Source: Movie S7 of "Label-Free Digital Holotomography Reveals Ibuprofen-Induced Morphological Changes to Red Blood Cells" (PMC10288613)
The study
The authors image living human red blood cells without dyes, using a holotomographic microscope that maps refractive index in 3D, and test how different ibuprofen concentrations (0.25 to 3 mM) act on cells from a healthy donor.

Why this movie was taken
It follows one cell closely at 1.5 mM ibuprofen, one of the higher concentrations tested. Blood was diluted in PBS and left to settle in a dish at 25 °C; by the protocol, the ibuprofen solution is added about 40 s after recording starts. The red object is a computer-rendered surface fitted by thresholding the refractive index, not a fluorescent marker. In an untreated disc-shaped cell, the inner part has a lower refractive index than the outer part. Single view; tomograms were acquired every 2 s for 20 min; the clock at lower right runs from 00:00 to 20:00 (min:s). Scale bar 1 µm.

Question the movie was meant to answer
Does the shape or surface of a single red blood cell change after this ibuprofen concentration is added, and if so, how and when over 20 min?

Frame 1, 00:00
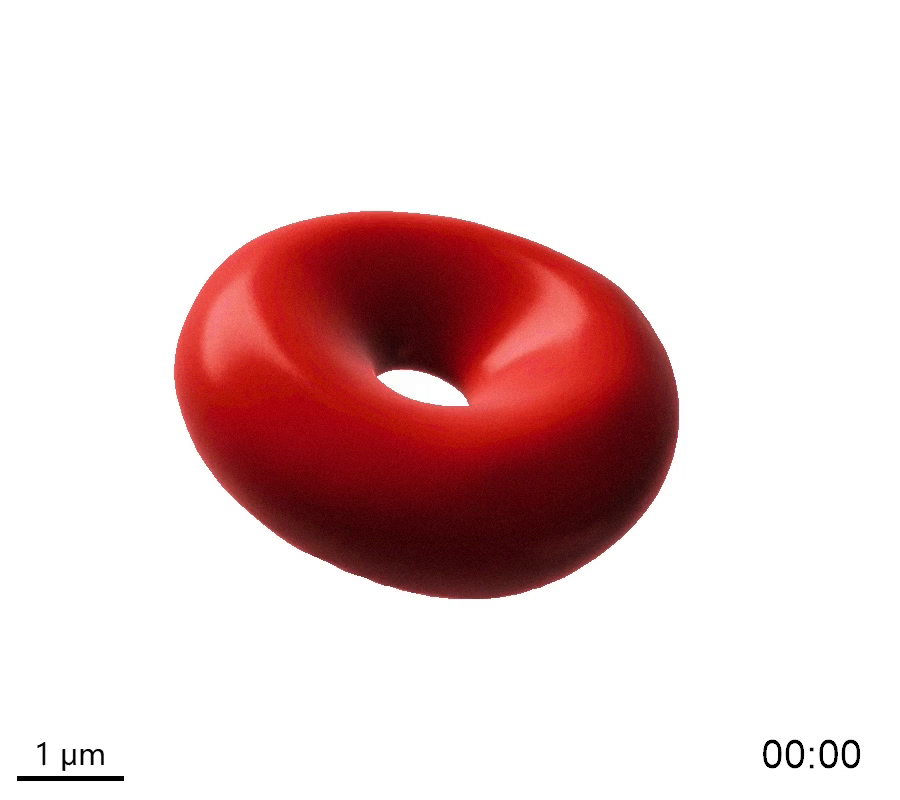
The cell is a resting, drug-free discocyte: a smooth, thick rim surrounds a deep central dimple, with no spicules or blebs, and by the protocol ibuprofen arrives only about 40 s from now. The dimple appears as an open hole because the thin centre, with its lower refractive index, falls below the surface threshold; membrane and cytoplasm continue across it in the real cell. The slightly oval outline is probably tilt or normal variation.

A human red cell has no nucleus or organelles. It is a concentrated haemoglobin solution, the main source of refractive-index contrast here, enclosed by a lipid bilayer tied to a spectrin–actin network through ankyrin–band 3 and protein 4.1 junctions. Its surplus of membrane area over volume allows the biconcave shape, which aids gas exchange and squeezing through capillaries. That shape depends on bilayer curvature, skeletal elasticity and ion-controlled volume.

The experiment challenges this balance. Ibuprofen is amphiphilic and mostly anionic at neutral pH; in other work, such molecules tend to expand the outer leaflet, favouring outward bumps and spicules (echinocytosis). Inner-leaflet expansion would instead favour cupping, while swelling would fill the dimple. This smooth disc is the baseline for telling these apart.

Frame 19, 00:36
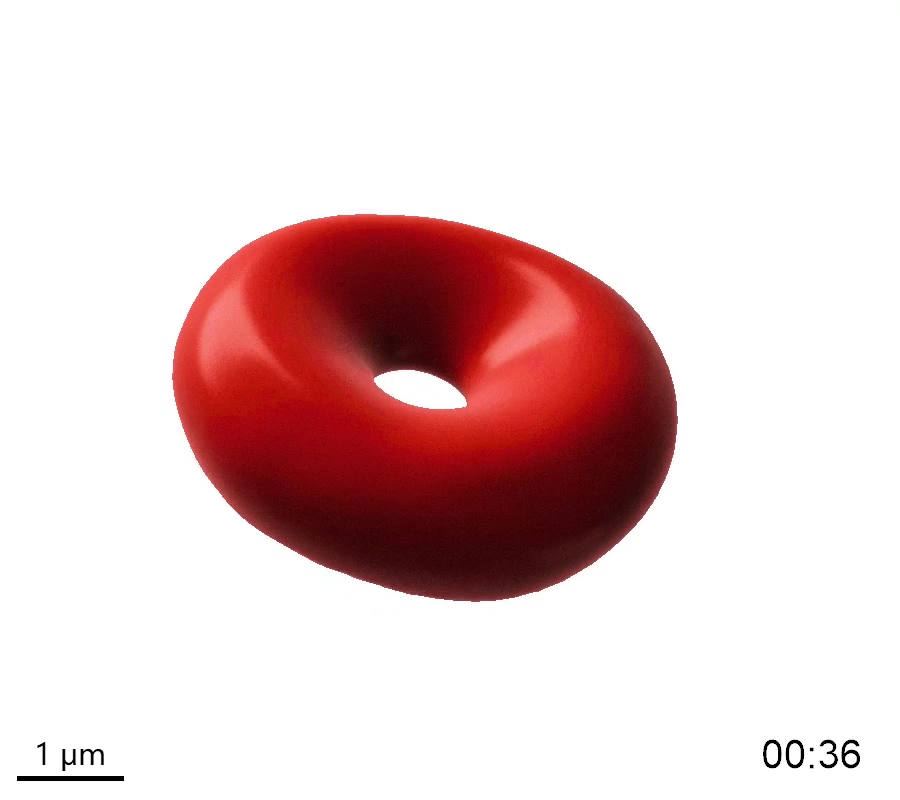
The cell holds its discocyte shape through the drug-free baseline: up to 00:36, just before ibuprofen is due, the rim stays smooth, the outline keeps its length to within about 0.03 µm, and no spicule or bleb appears. Settling in PBS at 25 °C, repeated imaging and contact with the dish have therefore not visibly begun to reshape it, which matters because in other work closeness to glass can itself turn discs into echinocytes (PMC6474605).

The only small trend is in the dimple: its opening widens by about a quarter in area over the first 20 s, then falls back slightly and levels off. Settling or slight rocking of the cell could do this, as could a small drift of the central refractive index around the surface threshold. Red cell membranes are known to flicker through thermal and ATP-dependent motion, but at one tomogram every 2 s the remaining shifts could equally be reconstruction noise. These changes set the level that any later drug response must exceed.

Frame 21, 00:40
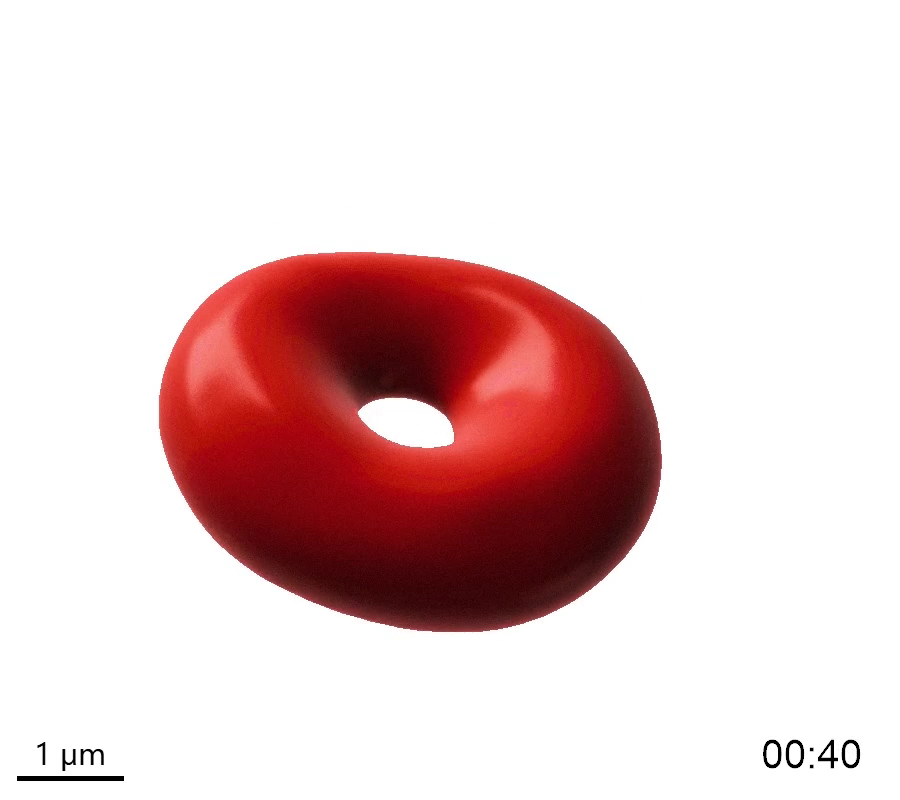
The cell is displaced as a whole by about 0.35 µm at the moment ibuprofen is due, but it remains a smooth discocyte. The rim and dimple move together, and the outline keeps nearly the same length and breadth, as expected if the cell is pushed or the dish or focus shifts slightly. The timing suggests that adding the solution disturbed the fluid, though the addition itself is not visible.

The central opening grows by nearly half in area within these 4 s, well beyond its drug-free fluctuations, and the far rim looks a little flatter. A small change in tilt could produce both, as could slight bending of this soft cell or a brief thinning of the dimple floor; one time point cannot separate them. No spicule, bleb or filling of the dimple appears, so there is no sign yet of echinocytosis or swelling. Ibuprofen may be starting to reach the membrane, but the displacement is better read as mechanical than as a drug response, and the wider dimple could belong to either.

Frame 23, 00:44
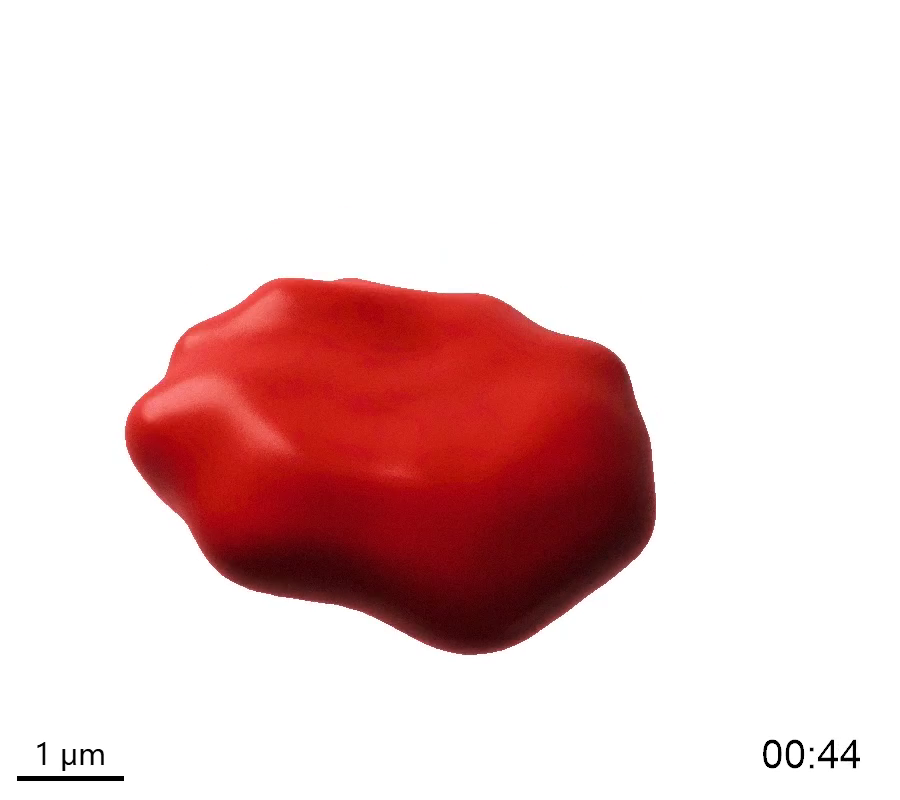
The cell leaves the discocyte state within 4 s and becomes a crenated disc, an early echinocyte form. The smooth rim breaks into several blunt lobes, most pronounced at one end, and the dimple gives way to a shallow, uneven face. The closed opening means the centre now exceeds the index threshold, probably because haemoglobin-rich cytoplasm has moved inward and thickened it. The lobes stretch the cell slightly, from about 4.8 to 5.1 µm long, while its breadth narrows from about 3.5 to 3.4 µm, so gross swelling is not evident, though volume is not measured here.

This speed and outward bumping fit ibuprofen inserting into the outer leaflet: in the bilayer-couple model, a small excess of outer-leaflet area is enough to bend membrane outward, while the spectrin network resists and keeps the bumps broad. ATP depletion would normally be far slower. Flow, or a brief local pH or osmotic shift on mixing, could contribute; high pH and high salt are also known to crenate red cells (PMC6474605). Persistence would argue against flow alone. The wider dimple at 00:40 may therefore have been the start of this response.

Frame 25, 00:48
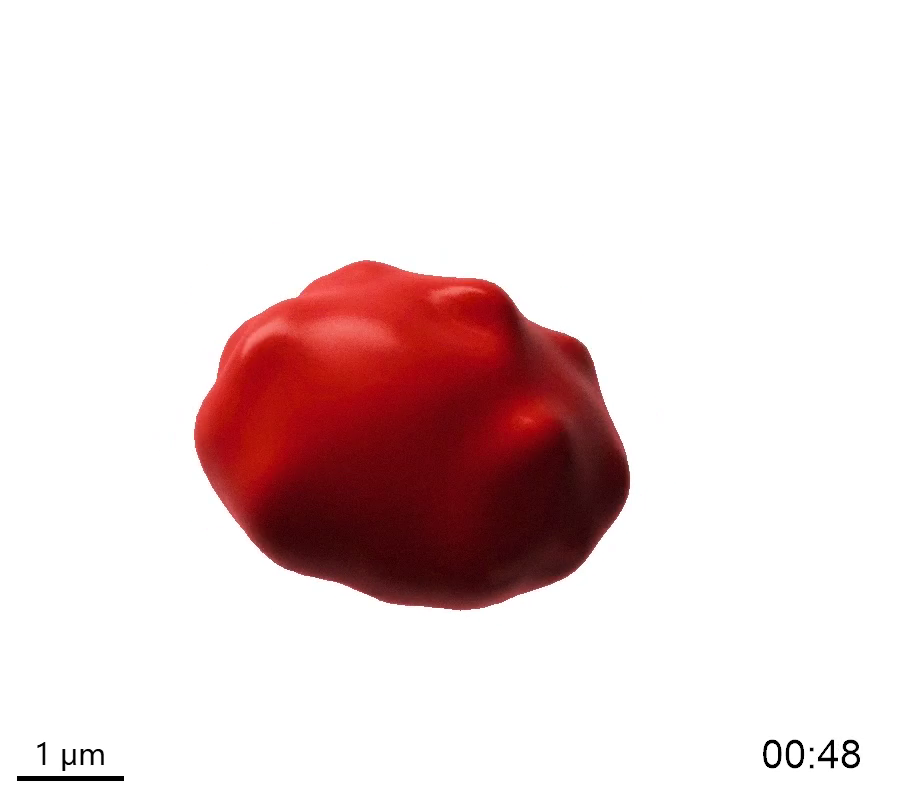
The cell moves further along the echinocyte pathway, from a crenated disc to a rounded body with bumps on its face as well as its edge. In 4 s its long axis shortens from about 5 to 4 µm while its breadth falls only slightly, and the shallow face becomes convex. Narrower knobs, some well under 1 µm wide, now replace several of the broad lobes.

This fits growing outer-leaflet excess: the bilayer gathers area into small outward-curved bumps, probably sized by the balance between membrane bending and stretching of the spectrin network. Drawing membrane into bumps would leave a more spherical body, so the cell can round up without swelling. Tilt may account for some of the shortening, and water loss remains possible, but tilt alone would not create new knobs. Continued remodelling weakens the idea of a brief flow distortion, although a pH or osmotic contribution is not excluded.

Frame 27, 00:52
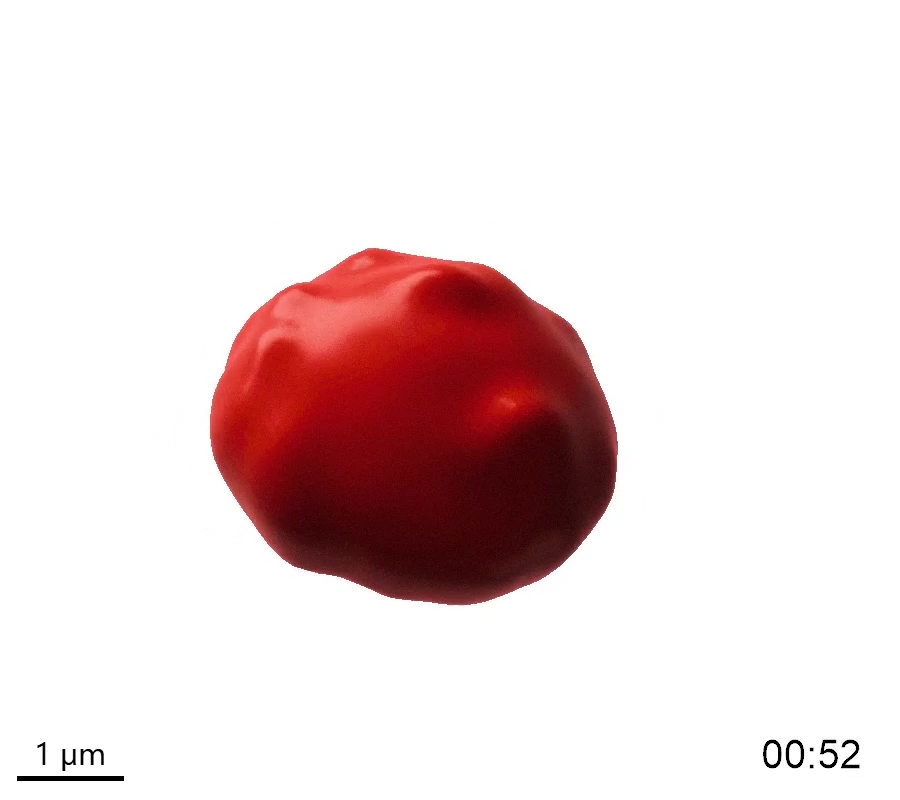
The cell continues toward a sphero-echinocyte, but changes more slowly than in the two preceding steps. Its long axis shortens by only about 0.3 µm, to 3.8 µm, while its breadth stays near 3.3 µm, so the outline becomes rounder. The knob on the face persists with a slight shift. Two knobs along the edge sink into broader contours, while smaller ridges and bumps sharpen on the opposite shoulder.

The persistent knob suggests a membrane deformation that outlasts any brief push by flow, whereas the others are still being remodelled. Outer-leaflet excess probably continues to favour outward curvature, with the bilayer and spectrin network redistributing it into finer bumps as the body rounds. Some apparent flattening could be slight rotation, or spicules too thin for the index threshold to capture. Membrane loss by vesiculation is possible later in echinocytosis, but no vesicle is visible here.

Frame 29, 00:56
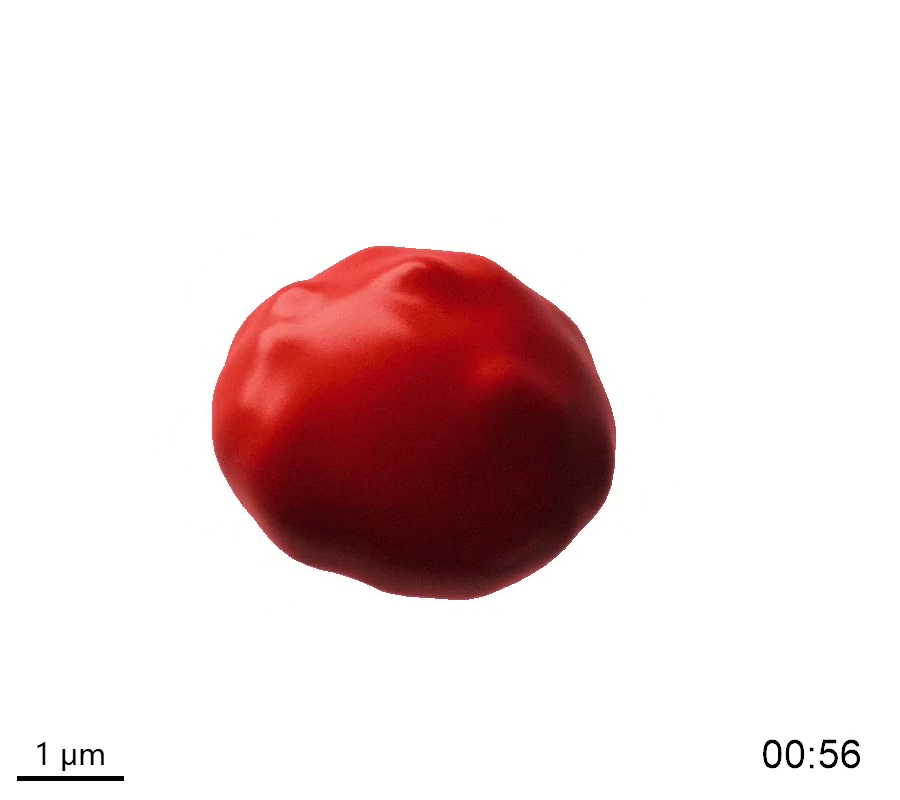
The cell's overall rounding has nearly paused: it remains an echinocyte close to 3.8 by 3.3 µm, with changes in outline now within the small fluctuations seen before the drug. The fast phase of the response, from disc to knobbly near-sphere, therefore took only about 12 s from 00:40. The cell does not relax back toward a disc, which further weakens a passing flow disturbance as the explanation.

Local remodelling continues more gently. The knob on the face becomes lower and broader, and its crest moves about 0.3 µm toward the bumpy shoulder, where one ridge tightens into a more distinct knob. The neighbouring bumps barely move, so whole-cell rotation alone is a poor explanation. Probably the bilayer and spectrin network are still redistributing curvature among bumps after most of the gross shape change, although a spicule narrowing below the resolution limit could also look like a sinking knob.

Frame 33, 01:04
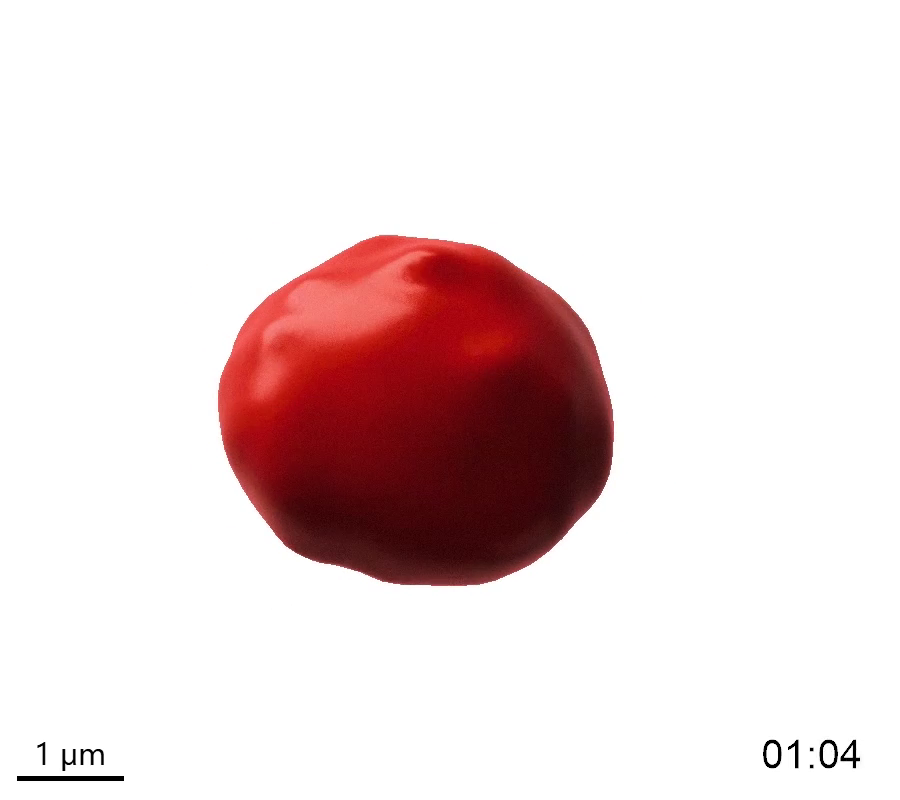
The echinocyte goes on shrinking very slightly in outline and smooths its surface, a small further step toward a sphero-echinocyte. Over 8 s its long axis loses nearly another 0.1 µm while its breadth stays near 3.3 µm, and the face knob sinks to a faint swelling as the separate bumps on the shoulder flatten and partly blend. The ridge at the shoulder's top persists, as does the shallow indentation on the opposite edge, so smoothing is uneven.

The bilayer and spectrin network are probably settling into a lower-energy arrangement, with broad bumps relaxing as the body becomes more tense. The membrane area from the fading bumps could lie in spicules too fine for the index threshold to capture, or could have been shed; neither is visible. The whole cell drifts by about 0.1 µm toward its pre-drug position, and the face knob moves toward the shoulder slightly more than this. My earlier case against rotation was too strong, because bumps near the edge would appear to move less during a small roll.

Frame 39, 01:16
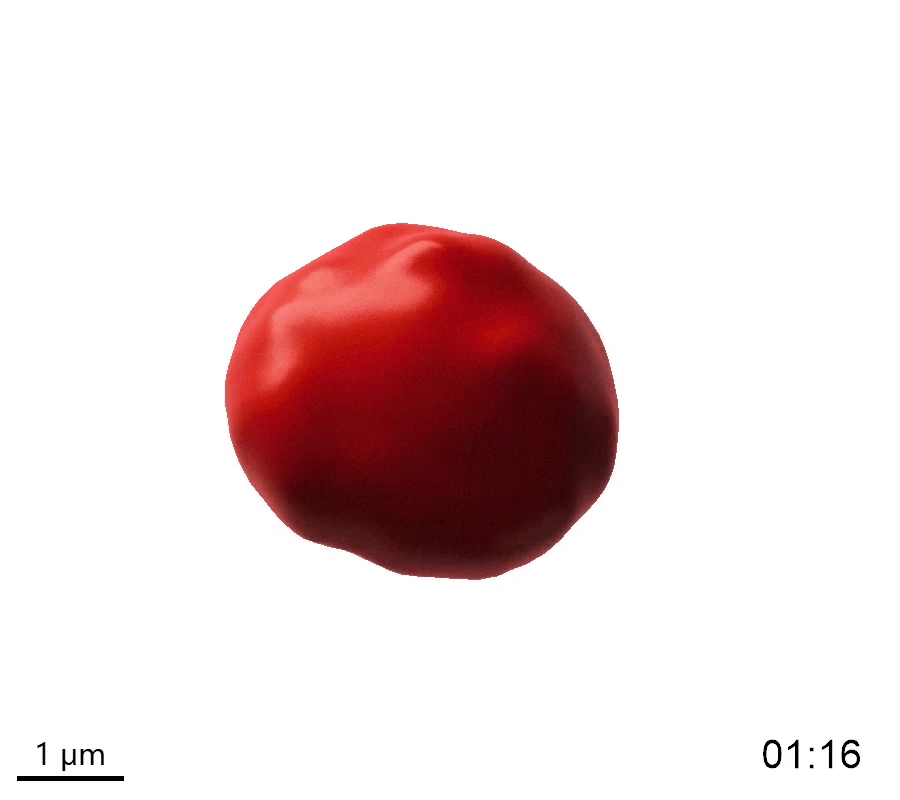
The cell settles into a plateau as a rounded, weakly bumpy echinocyte, and the smoothing seen up to 01:04 does not clearly continue. Its body stays near 3.7 by 3.3 µm for these 12 s. The ridge at the top of the shoulder, the faint face swelling and the indentation on the opposite edge all persist and move together as the cell drifts by about 0.1 µm. The slight sharpening of some shoulder contours is no larger than the flicker between neighbouring time points.

The persistence of the same bumps suggests that membrane bending, the spectrin network and the drug-induced area difference are now close to mechanical balance. Ibuprofen probably partitions into the outer leaflet within seconds, so the fast phase may end once that exchange nears equilibrium. Slower steps, such as drug crossing to the inner leaflet, volume change or vesicle loss, could still shift the balance; nothing here shows them, nor any return toward a disc.

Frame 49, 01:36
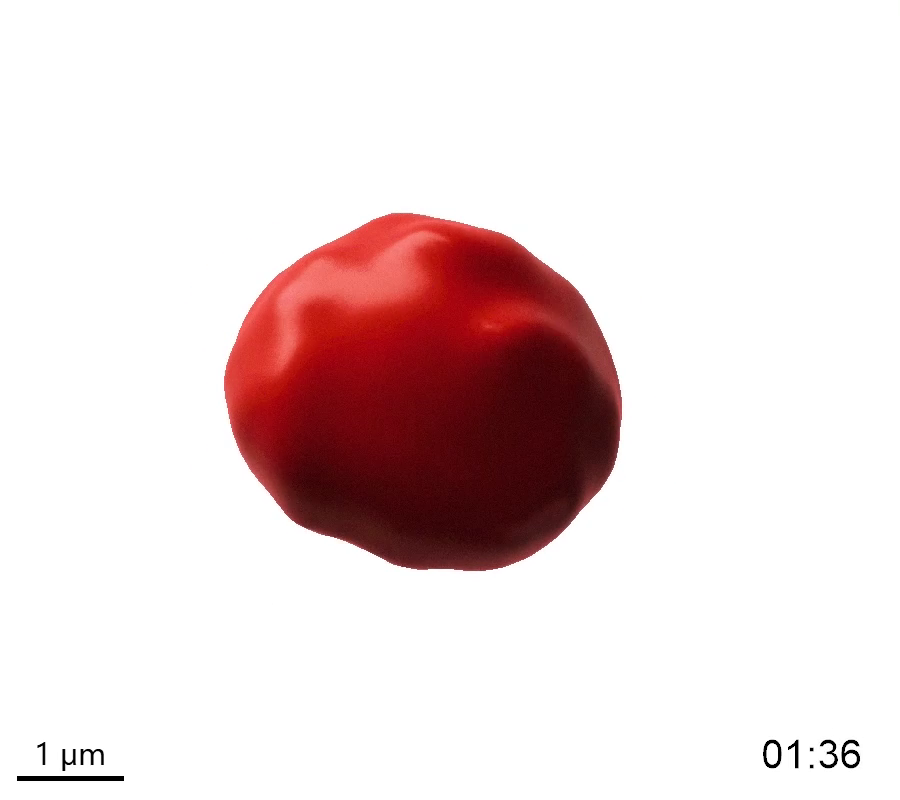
The echinocyte keeps its rounded body, near 3.7 by 3.3 µm, but its surface is not fully settled: the faint face swelling rises again into a defined ridge reaching toward the nearby edge. It stays low until about 01:28, then sharpens mostly over the last 4–8 s, as the hollow between it and the shoulder deepens. The shoulder's top ridge and the indentation on the opposite edge persist, and the cell drifts by only about 0.1 µm, so a roll of the whole cell explains this poorly.

The membrane and spectrin network are probably still shifting area and curvature between neighbouring bumps at nearly constant overall shape. Continued ibuprofen exchange could drive this, as could slow skeletal relaxation, though the ridge is clearest at a single time point and may prove a fluctuation. My reading of near mechanical balance at 01:16 therefore applies better to the body than to its bumps. No vesicle or return toward a disc appears.

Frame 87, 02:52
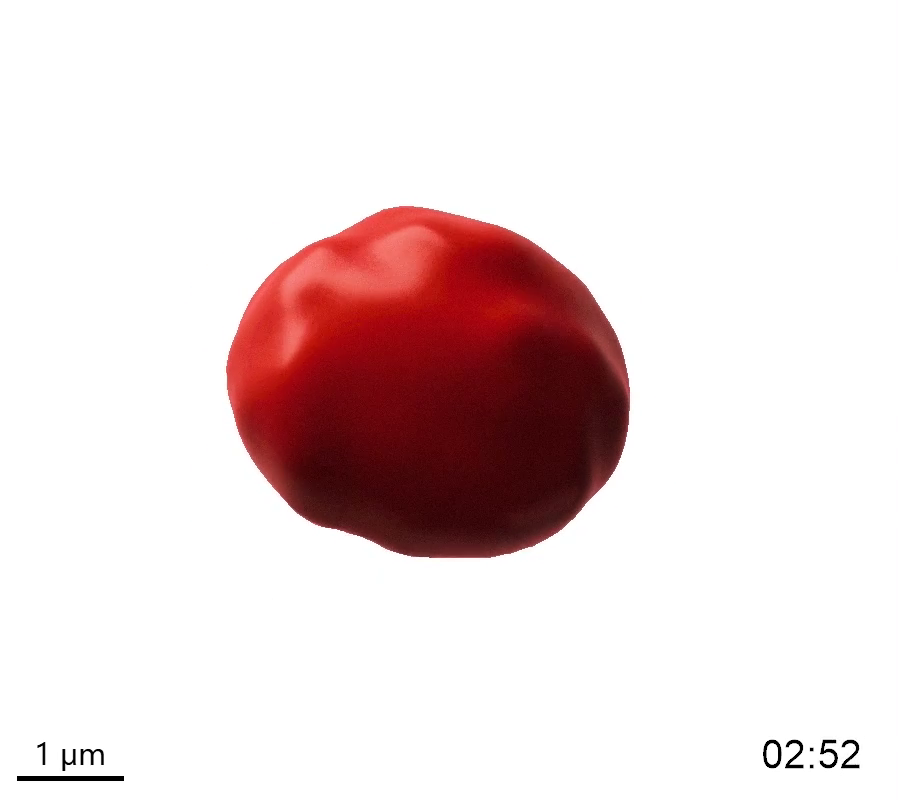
The cell stays in its echinocyte plateau: over these 76 s the body remains near 3.7 by 3.3 µm, while its surface relief changes slowly and locally. The face ridge loses its sharp crest by 01:48 and then fluctuates as a lower, broader swelling, so the sharpening I described at 01:36 was mostly transient. The edge bump beyond that ridge fades by about 02:16. On the shoulder, a small hollow between neighbouring bumps becomes more distinct from about 02:00–02:16 and persists, as does the indentation on the opposite edge.

Because some bumps fade while others become better defined, the membrane is probably redistributing curvature over a spectrin network that holds the overall form, without a new global change in leaflet balance. Slight rolling could contribute. The lasting shape suggests ibuprofen's effect is sustained while the drug presumably remains in the bath. The cell shows no recovery toward a disc, swelling or visible vesicle, though its volume is not measured here.

